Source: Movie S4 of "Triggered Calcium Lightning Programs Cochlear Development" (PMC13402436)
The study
The authors image calcium in freshly isolated cochleae from newborn rats, before hearing starts. They focus a femtosecond laser briefly (500 ms, about 3 × 3 µm) on single inner supporting cells of Kölliker's organ to stimulate them, and add drugs to test what the calcium response needs.

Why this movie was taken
It belongs to the drug tests on the laser-evoked response. Three panels, left to right, labelled EDTA (to deplete calcium), 2-APB (to inhibit IP3 receptors) and Octanol (to inhibit gap junctions). Green is probably the calcium dye Cal-520, brighter when calcium rises. Red dots probably mark the laser targets (one, three and three); the paper does not explain them. Confocal imaging. Each panel has its own clock, starting near 2 s; the last frame reads about 49, 43 and 62 s. Scale bar 50 µm. No untreated control is shown. The rats were probably 4 or 7 days old.

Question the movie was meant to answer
With each drug present, does calcium change after laser stimulation, and if so where and how far?

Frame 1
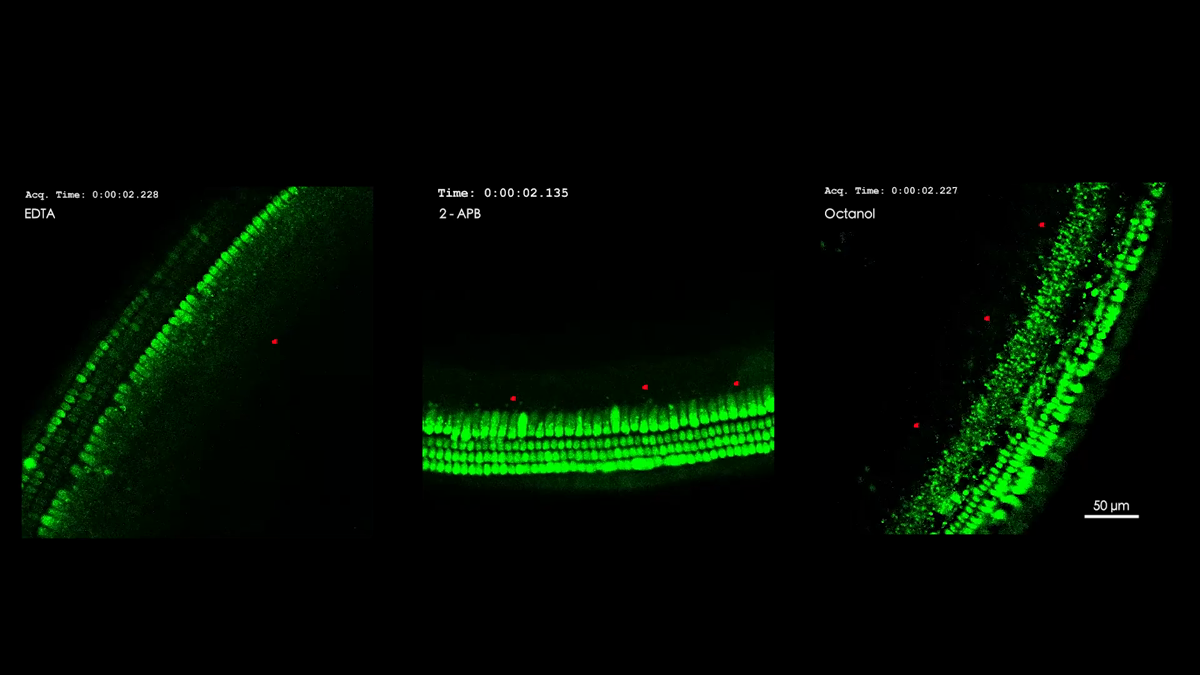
Each panel shows a strip of immature organ of Corti, with rows of inner and outer hair cells and, on the medial side, Kölliker's organ, a transient epithelium of tall supporting cells. In other work on the pre-hearing cochlea, these supporting cells spontaneously release ATP, probably through connexin hemichannels. The ATP acts on purinergic receptors, chiefly Gq-coupled P2Y1, and releases calcium from internal stores [PMC7015667]. Calcium waves spread through further ATP release and through gap junctions, while ion fluxes depolarise nearby inner hair cells, driving auditory nerve activity before sound can.

The laser replaces the spontaneous trigger, and each drug tests one link: calcium supply (EDTA, presumably mainly extracellular), IP3-dependent release (2-APB, which also affects store-operated entry) and cell coupling (octanol, which can also block hemichannels).

The 2-APB tissue already shows what is probably a spontaneous calcium event: a diffuse patch of Kölliker's organ, about 45 × 35 µm and cut off by the field edge, carries raised Cal-520 signal beside the outer target nearest that edge. Around the other targets Kölliker's organ is dim. Hair cells carry most of the signal, probably from stronger dye loading as much as higher calcium, and the outer rows are patchy in EDTA. In octanol a broad speckled band lies where the inner hair cells and their bordering cells should be, so that row is not clearly resolved. One frame cannot show whether the patch is rising or fading.

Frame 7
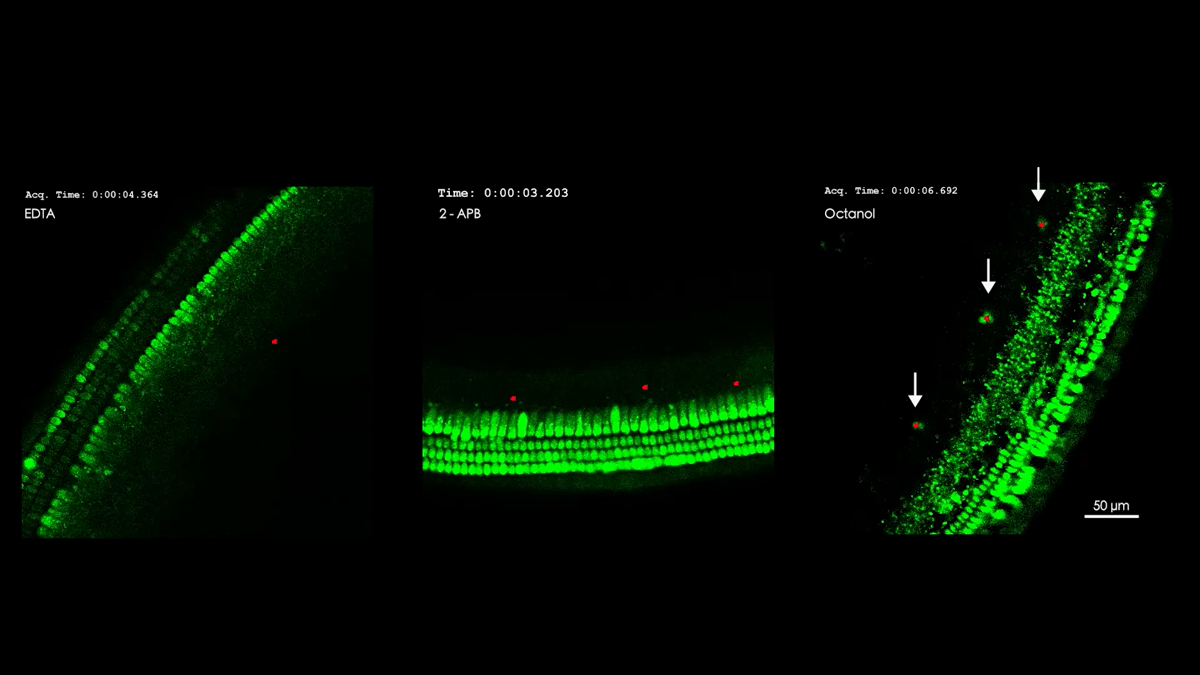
In octanol, the targeted supporting cells of Kölliker's organ are raising their calcium. At all three sites Cal-520 is dark at 2.2 s and brighter by 5.6 s, and it is still climbing: between 5.6 and 6.7 s the middle rise grows by about half and the outer two roughly double. That clock step from 2.2 s is about 3.4 s instead of the usual 1.07 s, so the laser probably fired in the gap, hiding the onset.

Each rise spans only about 10–17 µm, roughly a cell or two, and the hair cells show no matching change. Starting the response therefore does not need octanol-sensitive coupling. The laser could be releasing calcium from internal stores or letting it in through a briefly permeabilised membrane; this panel cannot separate these. The confinement so far fits blocked junctions or hemichannels, or a stimulus too weak for a wave, but a wave might still follow.

In 2-APB, the patch of raised calcium beside one outer target begins to fade at 3.2 s without travelling along Kölliker's organ, so it is probably the tail of a spontaneous event and not a laser response. EDTA shows no change at its target. Neither clock shows a gap yet, so the silence of those targets is not evidence of block.

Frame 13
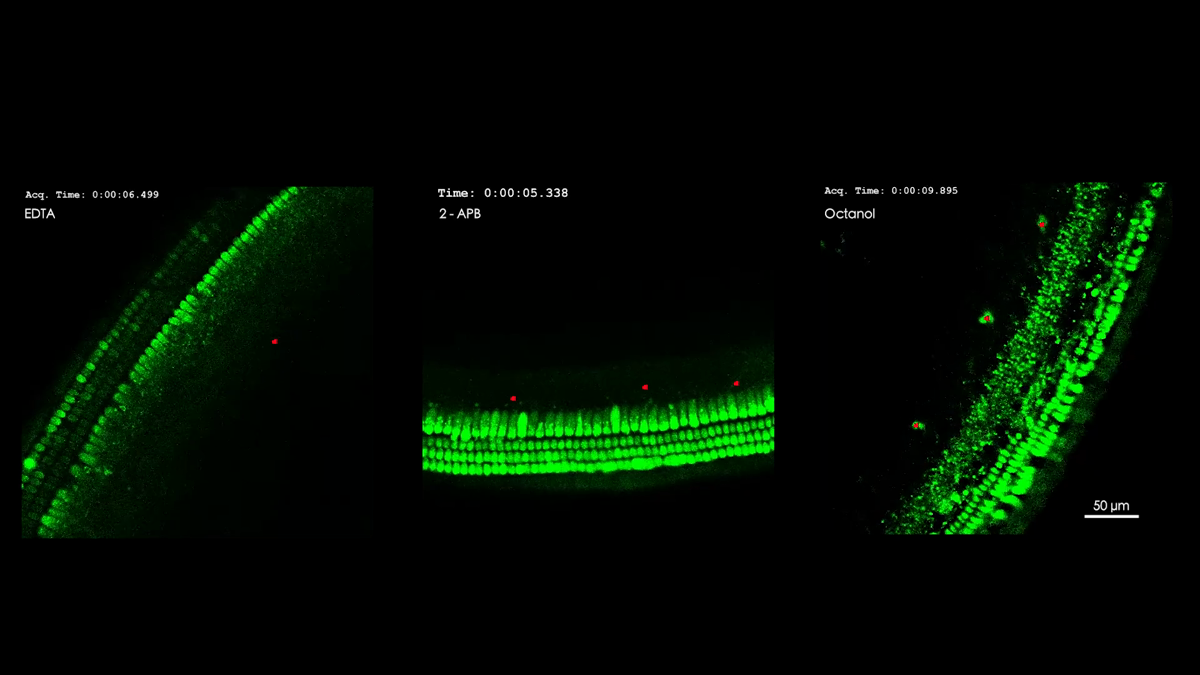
In octanol, the targeted supporting cells keep loading with calcium without passing it on. From 6.7 to 9.9 s Cal-520 climbs at all three sites, by about a third to a half over the 2.2 s baseline at the middle one and roughly twofold at the outer two. The bright footprints fill out slightly, to about 15–20 µm with blur, yet each still covers only a cell or two and the surrounding Kölliker's organ stays dark. Calcium release or entry is therefore still outpacing removal several seconds after the laser, as expected of continued entry, repeated store release or a leaky, injured membrane.

At the roughly 10–15 µm/s reported for the start of damage-evoked waves in cochlear explants [PMC10899329], a front would have travelled some 40 µm or more in the 4 s since the rise was first seen. Its absence fits blocked transfer, through gap junctions, reduced ATP release by hemichannels, or both, although weak stimulation remains possible.

In 2-APB, the patch beside the outer target has lost about half its extra signal by 5.3 s, recovering in place as a spontaneous event would. EDTA shows no change at its target. Both clocks still run evenly, so neither tissue was probably stimulated yet.

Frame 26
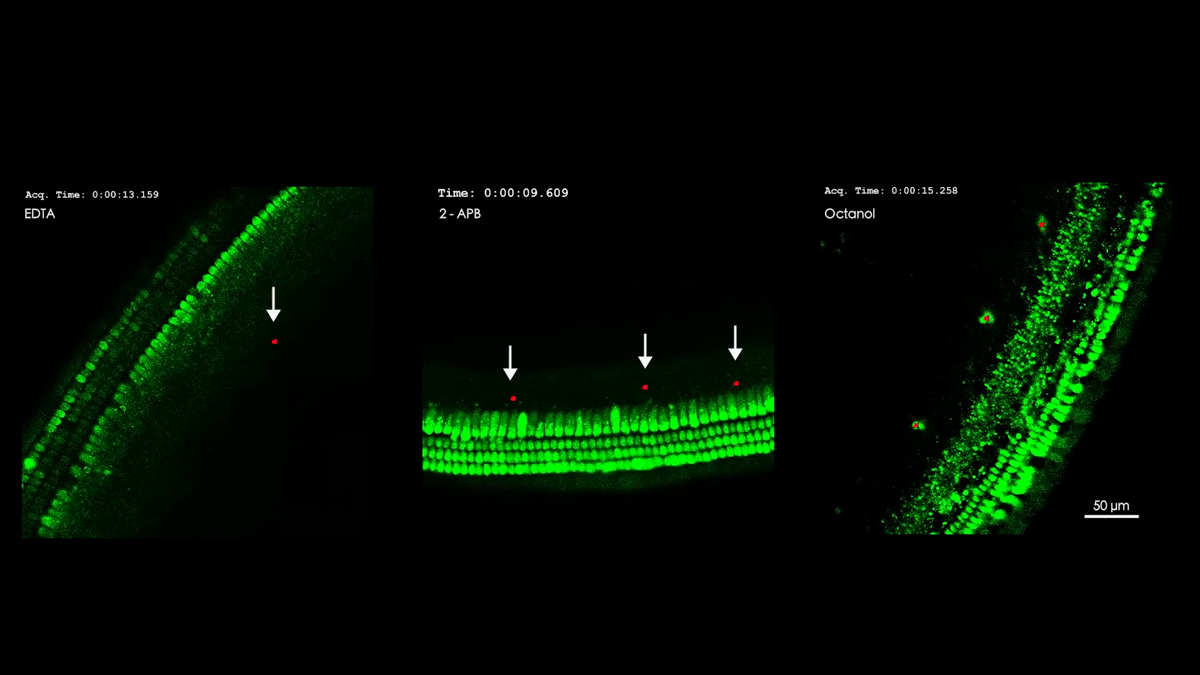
In EDTA, the targeted supporting cell has probably now been stimulated but does not raise its calcium. That clock jumps from 9.7 to 13.2 s, the same roughly 3.4 s gap that preceded the octanol response, yet Cal-520 stays dark at the target, with no wave and no matching change in the hair cells. The octanol cells were already bright in the first image after their gap. The contrast may mean that the rise needs calcium from outside, or stores that EDTA has indirectly drained. Against simple removal of outside calcium, lowering it makes Kölliker's organ more active in other work, probably by opening hemichannels [PMC3408374, PMC7015667]; store depletion, or a missed or weak hit on this single dim target, is therefore a serious alternative. A brief transient could also be hidden in the gap.

In octanol, the targeted cells have kept calcium high for almost 10 s without recruiting neighbours. The middle site and one outer site have reached a plateau, while the other outer site is still slowly climbing.

In 2-APB, the spontaneous patch beside the outer target has nearly returned to background by 9.6 s. Arrows now mark that tissue's targets, but its clock still advances evenly, so stimulation is probably imminent. The cells beside the fading patch may still be partly refractory.

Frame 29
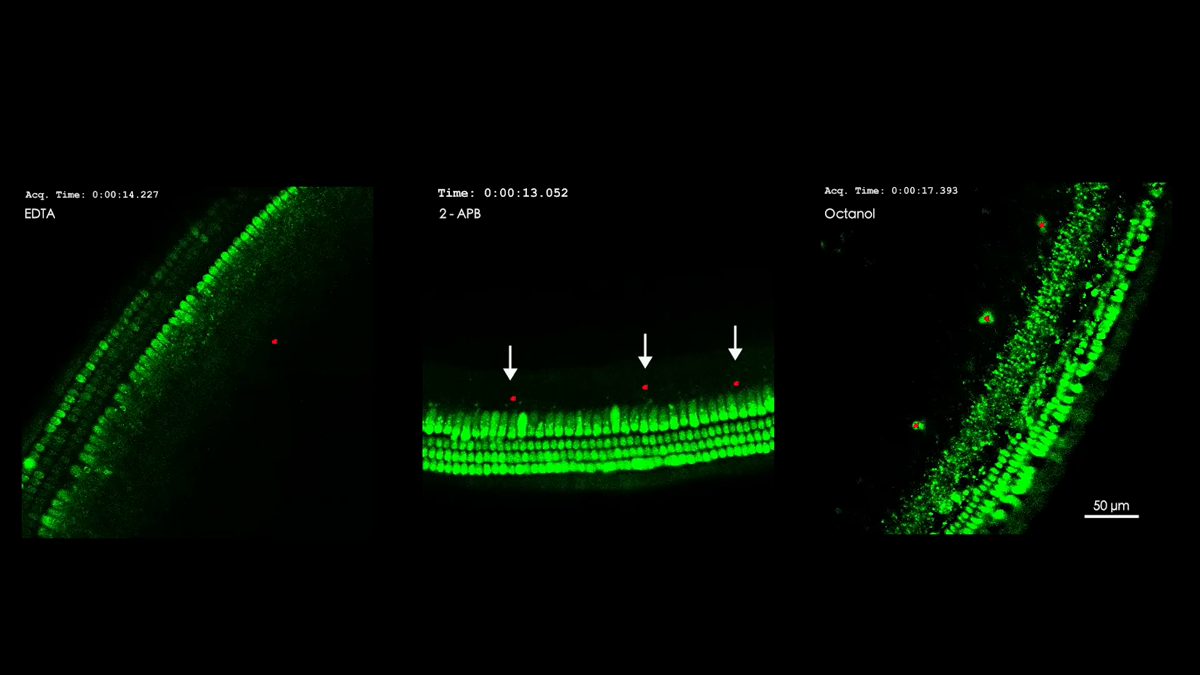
In 2-APB, the targeted supporting cells have probably now been stimulated, and none has yet raised its calcium. That clock jumps from 9.6 to 13.1 s, the same roughly 3.4 s gap as in the other panels, yet Cal-520 stays dark at all three targets and the nearby inner hair cells hold steady. The octanol cells were already bright in their first image after the gap, so here the start is at least slower. That could reflect a need for IP3-receptor release, or for store-operated entry that 2-APB also blocks, but a weaker stimulus would delay the response too: in undrugged tissue from the same study, low laser power gives local rises that are barely visible at first and take several seconds to build. One image cannot tell delay from block, and dim dye, a missed focus or a brief transient hidden in the gap remain possible.

In EDTA, the target is still dark a second later, with no delayed rise. In octanol, the targeted cells remain bright and isolated.

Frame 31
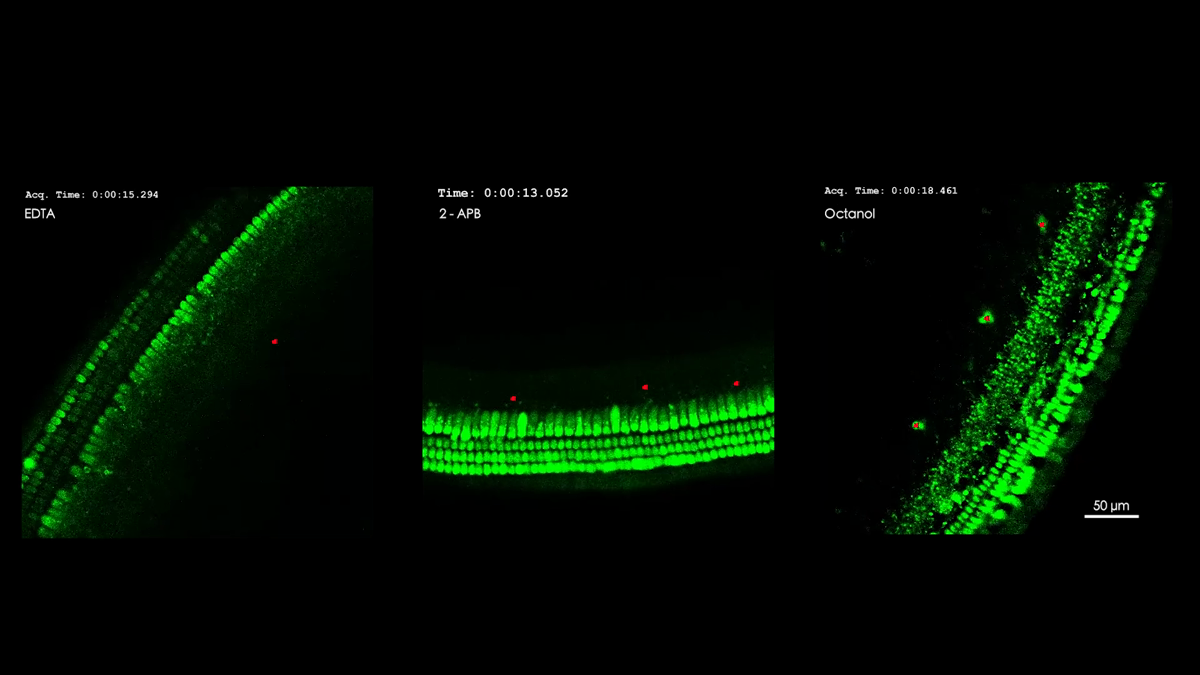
The tissue does not visibly change over this interval. In octanol, the three targeted supporting cells still hold their calcium high at 18.5 s, about 13 s after the rise was first seen, and the Kölliker's organ cells around them stay dark. At the wave speeds reported in this tissue, a front could by now have crossed most or all of the roughly 100 µm between neighbouring targets. The failure to recruit neighbours is therefore unlikely to be mere delay, although a stimulus too weak to launch a wave is still possible without a control.

In EDTA, the targeted cell remains dark about 2 s after its presumed stimulation, with no late store release or calcium entry large enough to see. The hair cells keep their Cal-520 signal, so EDTA has not caused a general loss of dye or cells.

The 2-APB clock still reads 13.052 s, so that panel is a repeated image and adds nothing to its single presumed post-stimulus time point.

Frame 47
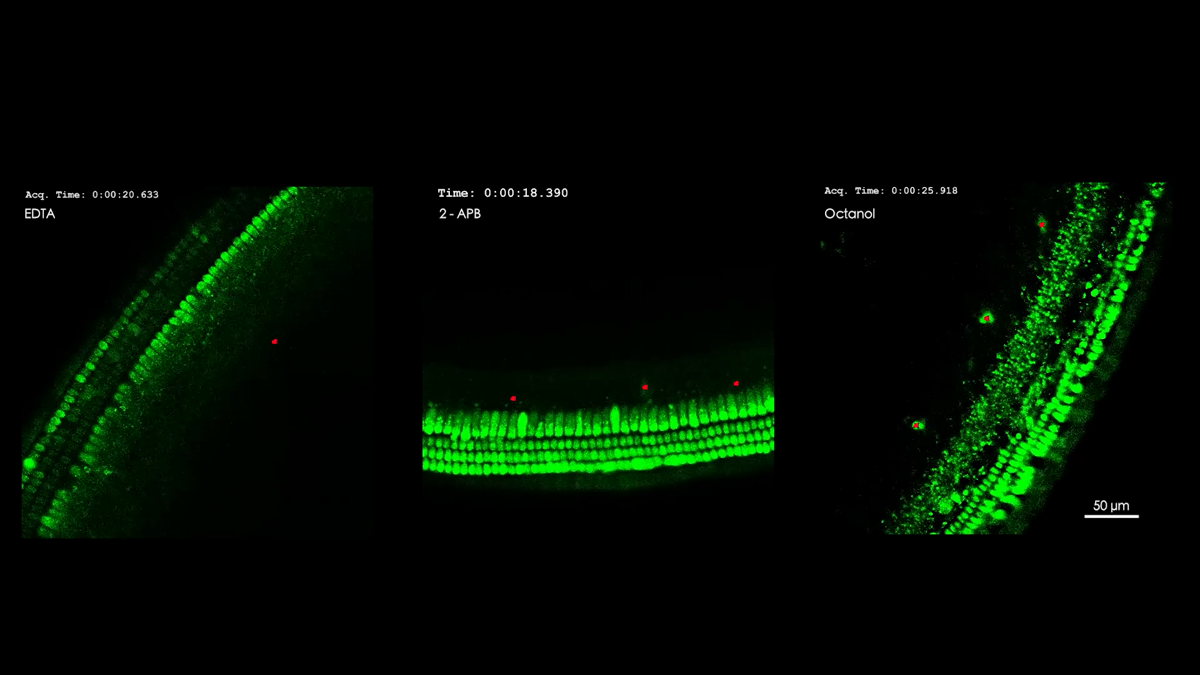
In 2-APB, one of the three stimulated cells now raises its calcium, slowly and locally. At the middle target Cal-520 first lifts at 14.1 s, just after the image at 13.1 s that showed nothing, and climbs steadily to 18.4 s, when it is about three-quarters above its resting level. The signal fills an elongated area of roughly 19 × 12 µm stretching toward the inner hair cells, probably one tall supporting cell or two. The other two targets stay flat, no wave forms and the adjacent inner hair cells do not respond. 2-APB has therefore not abolished the laser response everywhere: IP3 receptors may be only partly blocked, or calcium may enter through a laser-damaged membrane. The slow climb resembles that of weakly stimulated, undrugged cells in the same study, so a low laser dose is another explanation for the small size.

In EDTA, the target is still dark more than 7 s after its presumed stimulation. A few separate cells among the outer hair cell rows, hair cells or the Deiters' cells between them, do brighten near 20 s, so EDTA has not stopped every calcium signal in this tissue.

In octanol, the targeted cells stay bright and isolated at 25.9 s, over 20 s into their response; one outer site has continued to brighten.

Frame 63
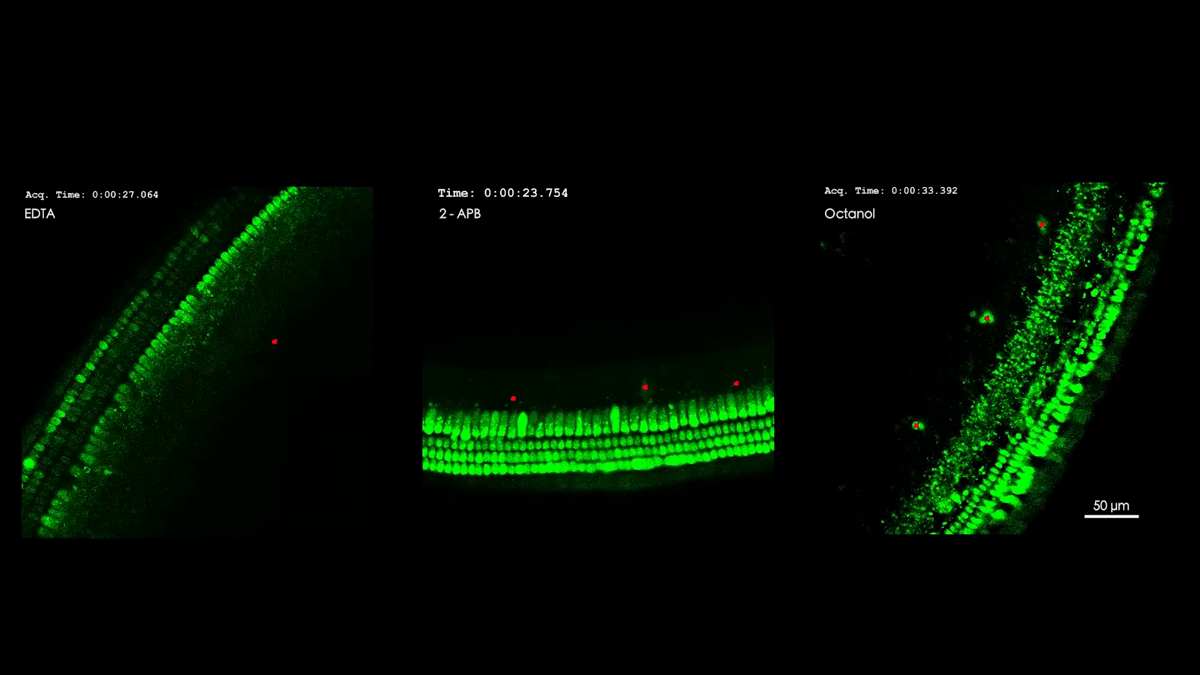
In octanol, the middle of the three stimulated sites may be starting to involve one neighbour. A small Cal-520 spot appears beside the target, on the side away from the hair cells, faint by 31.3 s and clearer at 33.4 s. It lies about 16 µm from the target, one or two cells away, and comes some 26 s after the first rise was seen. That is around 0.6 µm/s, far below the wave speeds reported here, so it is not a regenerative wave. A little IP3, calcium or ATP may be getting past an incomplete block; a membrane bleb from an injured target or a spontaneous rise would look similar. Strict isolation therefore no longer clearly holds at this site, while the other two stay bright and confined.

In 2-APB, the middle targeted cell goes on loading with calcium: by 23.8 s its signal is nearly twice the resting level, still only about 20 µm long, and the climb is slowing. Nothing spreads from it, and the other two targets remain silent. A response this local and slow fits partial block of IP3-dependent release, entry through damaged membrane, or weak stimulation.

In EDTA the target remains dark about 14 s after presumed stimulation, and the cells that had brightened among the outer hair cell rows are settling back.

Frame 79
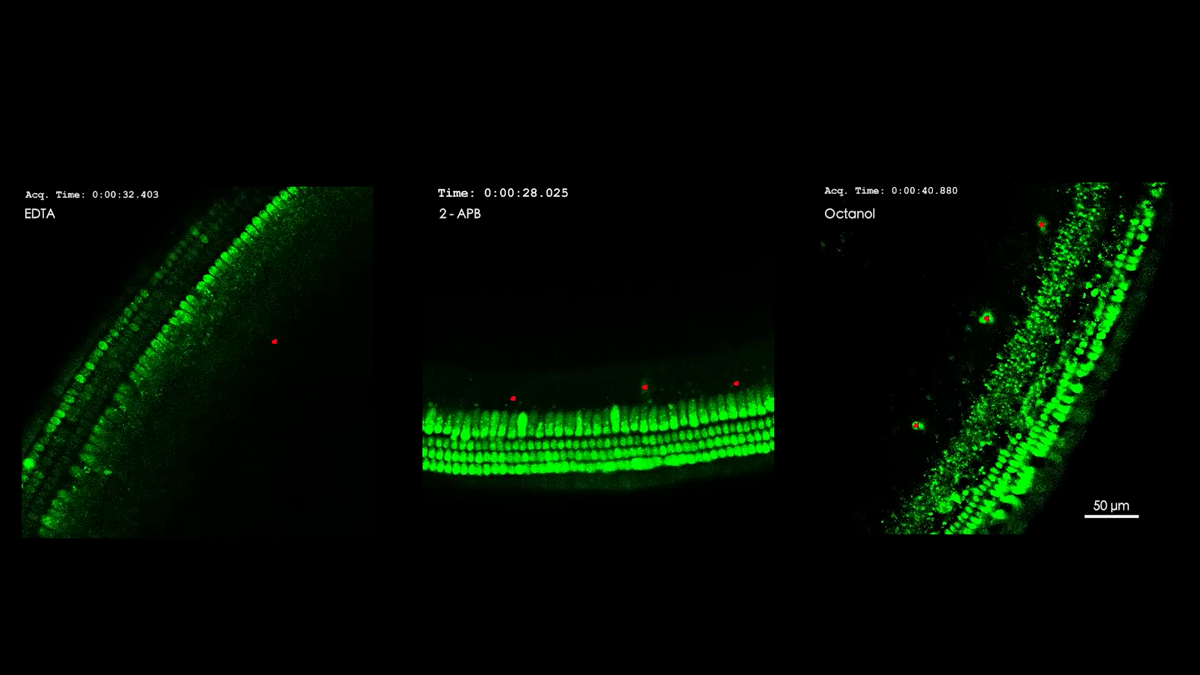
In octanol, the stimulated supporting cells still hold their calcium high at 40.9 s, about 35 s after the rise was first seen, and no wave spreads. The small Cal-520 spot beside the middle target peaks near 34.5 s and has largely faded by 40.9 s, so it is a transient. It is not alone: a second spot, about 29 µm from one outer target, glows from about 34.5 s to 41 s, and another comes up some 20 µm from the middle target. Each stays in place and brightens separately, without joining a front. Sporadic small events like these could be messenger leaking past the block, spontaneous activity that can no longer spread, or blebs from injured cells.

Such a long plateau in the targets suggests continuing calcium entry, perhaps store-operated or through a damaged membrane, or IP3 and calcium trapped because closed junctions cannot share them with neighbours.

In 2-APB, the middle targeted cell reaches its peak near 25–26 s, about twice its resting signal, and has eased only slightly by 28.0 s. The rise has thus lasted some 14 s without recruiting neighbours, and the other two targets stay silent. In EDTA, the target remains dark about 19 s after its presumed stimulation. No hair cell row responds in step with a target in any panel.

